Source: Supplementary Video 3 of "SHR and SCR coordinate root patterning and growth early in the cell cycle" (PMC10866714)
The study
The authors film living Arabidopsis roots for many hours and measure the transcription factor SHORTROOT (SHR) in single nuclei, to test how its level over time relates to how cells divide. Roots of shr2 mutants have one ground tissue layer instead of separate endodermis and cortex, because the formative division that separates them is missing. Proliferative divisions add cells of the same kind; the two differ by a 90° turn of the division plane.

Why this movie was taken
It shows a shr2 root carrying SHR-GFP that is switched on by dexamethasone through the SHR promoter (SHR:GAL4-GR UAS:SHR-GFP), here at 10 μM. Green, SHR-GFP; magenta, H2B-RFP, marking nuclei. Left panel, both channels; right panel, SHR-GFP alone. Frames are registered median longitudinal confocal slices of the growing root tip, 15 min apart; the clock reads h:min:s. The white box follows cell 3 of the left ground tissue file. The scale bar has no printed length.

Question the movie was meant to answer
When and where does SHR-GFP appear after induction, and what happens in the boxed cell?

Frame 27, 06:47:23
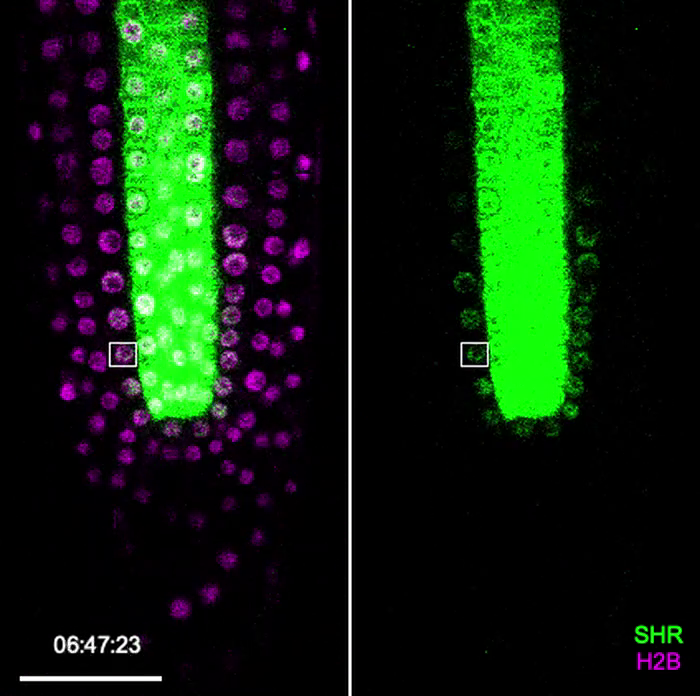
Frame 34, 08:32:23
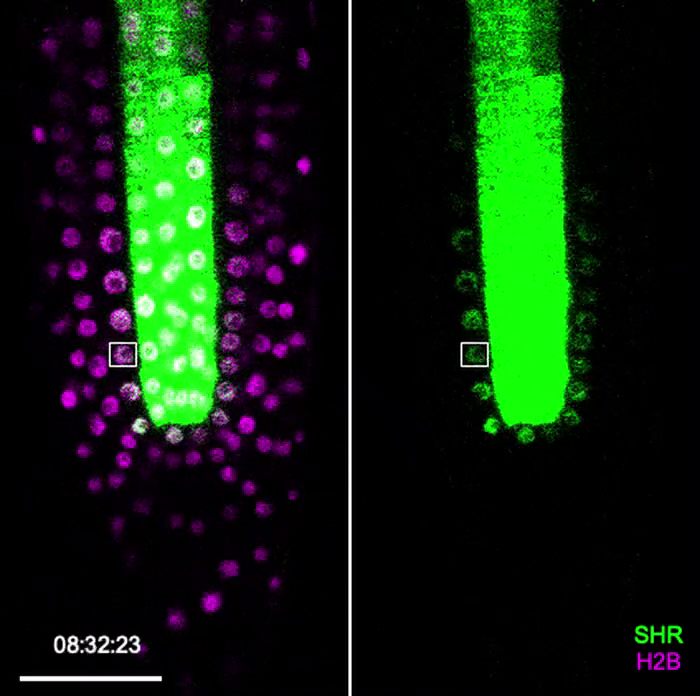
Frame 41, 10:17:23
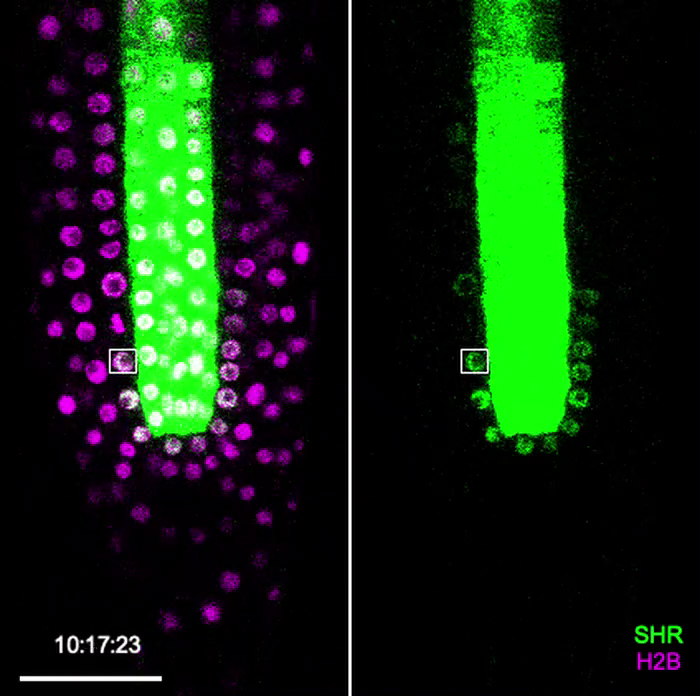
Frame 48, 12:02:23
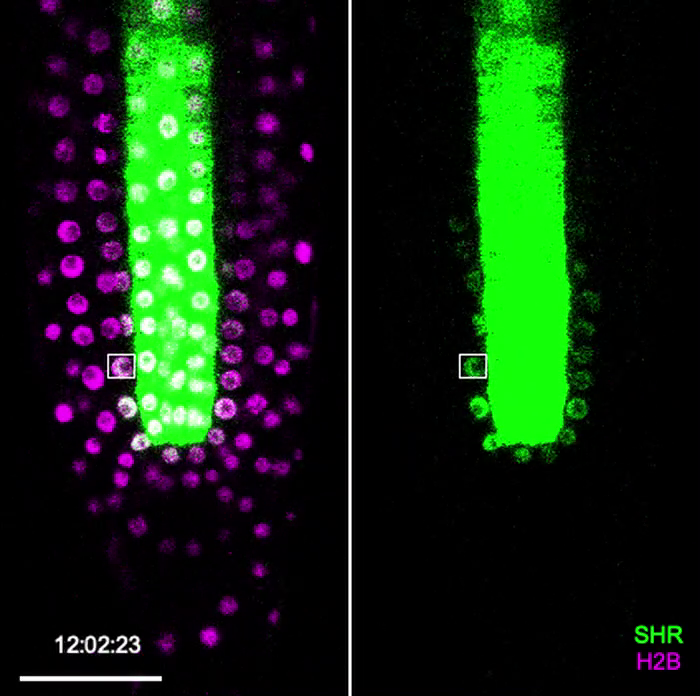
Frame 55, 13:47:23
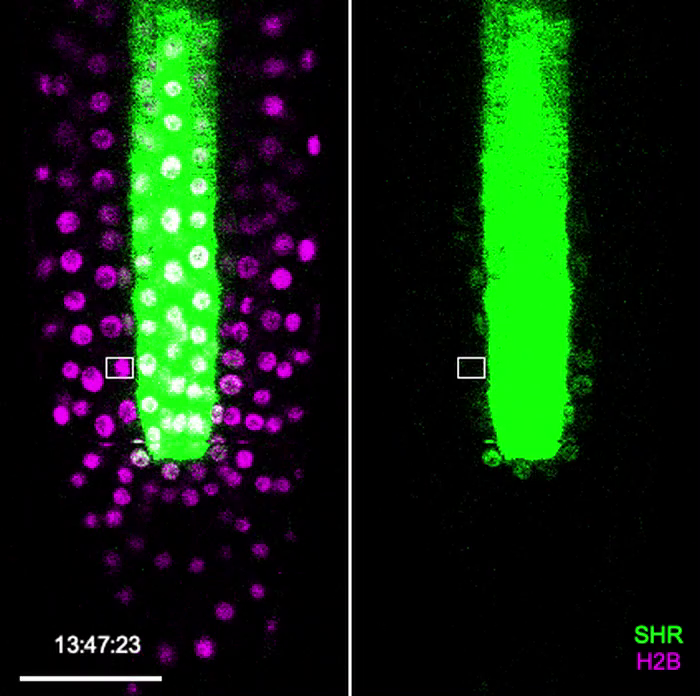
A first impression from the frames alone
Ground tissue nuclei lose SHR before chromatin visibly condenses, each cell on its own schedule. Seen: the cell just shootward of the box starts losing SHR-GFP near 9:32 and has about a third left at 10:02, while its nucleus is still round. The boxed nucleus brightens over the same frames. The boxed cell then falls to about a quarter by 13:32 with H2B unchanged, and is dark with compact H2B at 13:47. Its rootward neighbour loses most of its SHR by 13:47 while its H2B still looks like interphase. The lack of synchrony between cells argues against bleaching or shared focus drift. Inference: SHR is degraded or exported in late G2, or its nuclear anchor is lost first, so a cell sets its plane from SHR it held earlier. Dispersal at nuclear envelope breakdown cannot explain a loss that starts before it.

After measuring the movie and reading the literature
Some root nuclei lose SHORTROOT before visible mitosis
In one living root, two of four nuclei followed into division had clearly lost most of the patterning protein SHORTROOT in the last frame (15 minutes) before their chromosomes visibly compacted; how it is lost is untested.

No test of cause was possible here: the movie has no envelope or cell-cycle marker, no z-totals and no inhibitor. What can be tested is order, SHR against H2B.

Of four ground-tissue nuclei followed into mitosis, all are down to 0.23 or less of baseline SHR/H2B when chromatin is first compact, but only two (L4 and the boxed L3) are clearly low in the frame before, at 0.38 and 0.34, with a round nucleus and near-baseline H2B texture. L5 (0.62) and R2 (0.73) are within the range of non-dividing nuclei, and L5 was already shrinking and brightening in H2B. A fifth nucleus, rootward of the box, goes dark with H2B unchanged, but the movie ends before any mitosis. The reader's three named nuclei are thus confirmed; a rule for ground tissue is not.

In 68 overlapping non-dividing windows none fell below 0.5, but 13% fell below 0.75, so the apparent start at -30 min is not secure. Two non-dividing nuclei also fell by about 40% over an hour or so, so only a steep, deep loss is distinctive. Bleaching and drift are unlikely, because H2B in the same pixels is steady and neighbours are not synchronised.

Video 2, another root, gives one measured case: 86, 67, 14, then anaphase. It repeats the loss, but its dark frame may be prometaphase.

The reader's argument against envelope breakdown needs H2B to report envelope state, which it does not. My nucleolar-gap check does not rescue it, since it stayed unchanged in two of four compact nuclei. Leakage at mitotic entry remains my first choice at about 50%: green is nearly flat across L2 and R2, and chicken nuclei leak before visible condensation. But L3, L4, L5 and the Video 2 cell show no cytoplasmic gain, which speaks for degradation, about 30%. Whether a cell sets its plane from earlier SHR is untested.

The source paper, PMC10866714, is the nearest known work. Extended Data Fig. 1a plots, for one cell, SHR falling while H2B is nearly flat. Peer review discusses sharp SHR loss coinciding with mitosis, citing Cruz-Ramirez 2012, which I could not open. Smoothing over seven points and trimming of trajectory ends would blur the order. Figs 2-4 and Extended Data Figs 2-4, 6 and 7 remain unopened because no calls were left. What is new is small: the order, cell by cell, in two of four nuclei.

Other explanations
1) SHR degradation at late G2/prophase, about 30% (raised from 20%). For: the missing cytoplasmic gain in L3, L4, L5 and the Video 2 cell. Against: the authors say MG132 raised SCR-GFP but not SHR-GFP in Cruz-Ramirez 2012; L2 and R2 look dispersed.
2) Complete envelope breakdown only, H2B too coarse to show it, about 15%. For: 15 min frames, nuclei about 19 px wide, the Video 2 cell. Against: L3 and L4 keep 0.34-0.38 of SHR in a round nucleus at -15 min. The H2B nucleolar-gap test cannot help: it did not change even in compact chromatin in 2 of 4 cells (L4 0.57, R2 0.44 at t=0).
3) Focus drift or bleaching, under 5%: H2B in the same pixels is steady, neighbours are not synchronised.
4) Black-level clipping may exaggerate the fractions; it cannot make neighbours differ in timing.

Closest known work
PMC10866714 (source, opened in part): nearest. Same line; the drop is plotted for one cell in ED Fig. 1a and discussed in peer review. Left as new: only the cell-by-cell order against H2B compaction, secure in 2 of 4 nuclei.
PMC8823707 (opened): chicken cells lose nuclear barrier function before visible condensation, but most chromatin proteins, including transcription factors, leave after breakdown. Similar order, different organism.
PMC3841101 (passages read): no SHR loss at mitosis in those passages.
Cruz-Ramirez et al. 2012 Cell: not found in the searches (17, 29), not opened; known only from a check as reporting a similar decrease at mitosis. It may already resolve the order.

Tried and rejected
Loss at -30 min: all four cells within null range, so dropped. Loss at -15 min in L5 and R2: within null range, so dropped. Nucleolar gap as evidence of interphase: withdrawn, because it failed to change at compact chromatin in L4 and R2, and is 0.88-0.95 throughout in the Video 2 cell. Cytoplasmic gain: absent in four cells, against simple redistribution. Ring means in a check are contaminated near the stele. Stele nuclei unusable, green saturated. Bleaching and focus rejected. Video 11 CEI: stage not resolved.

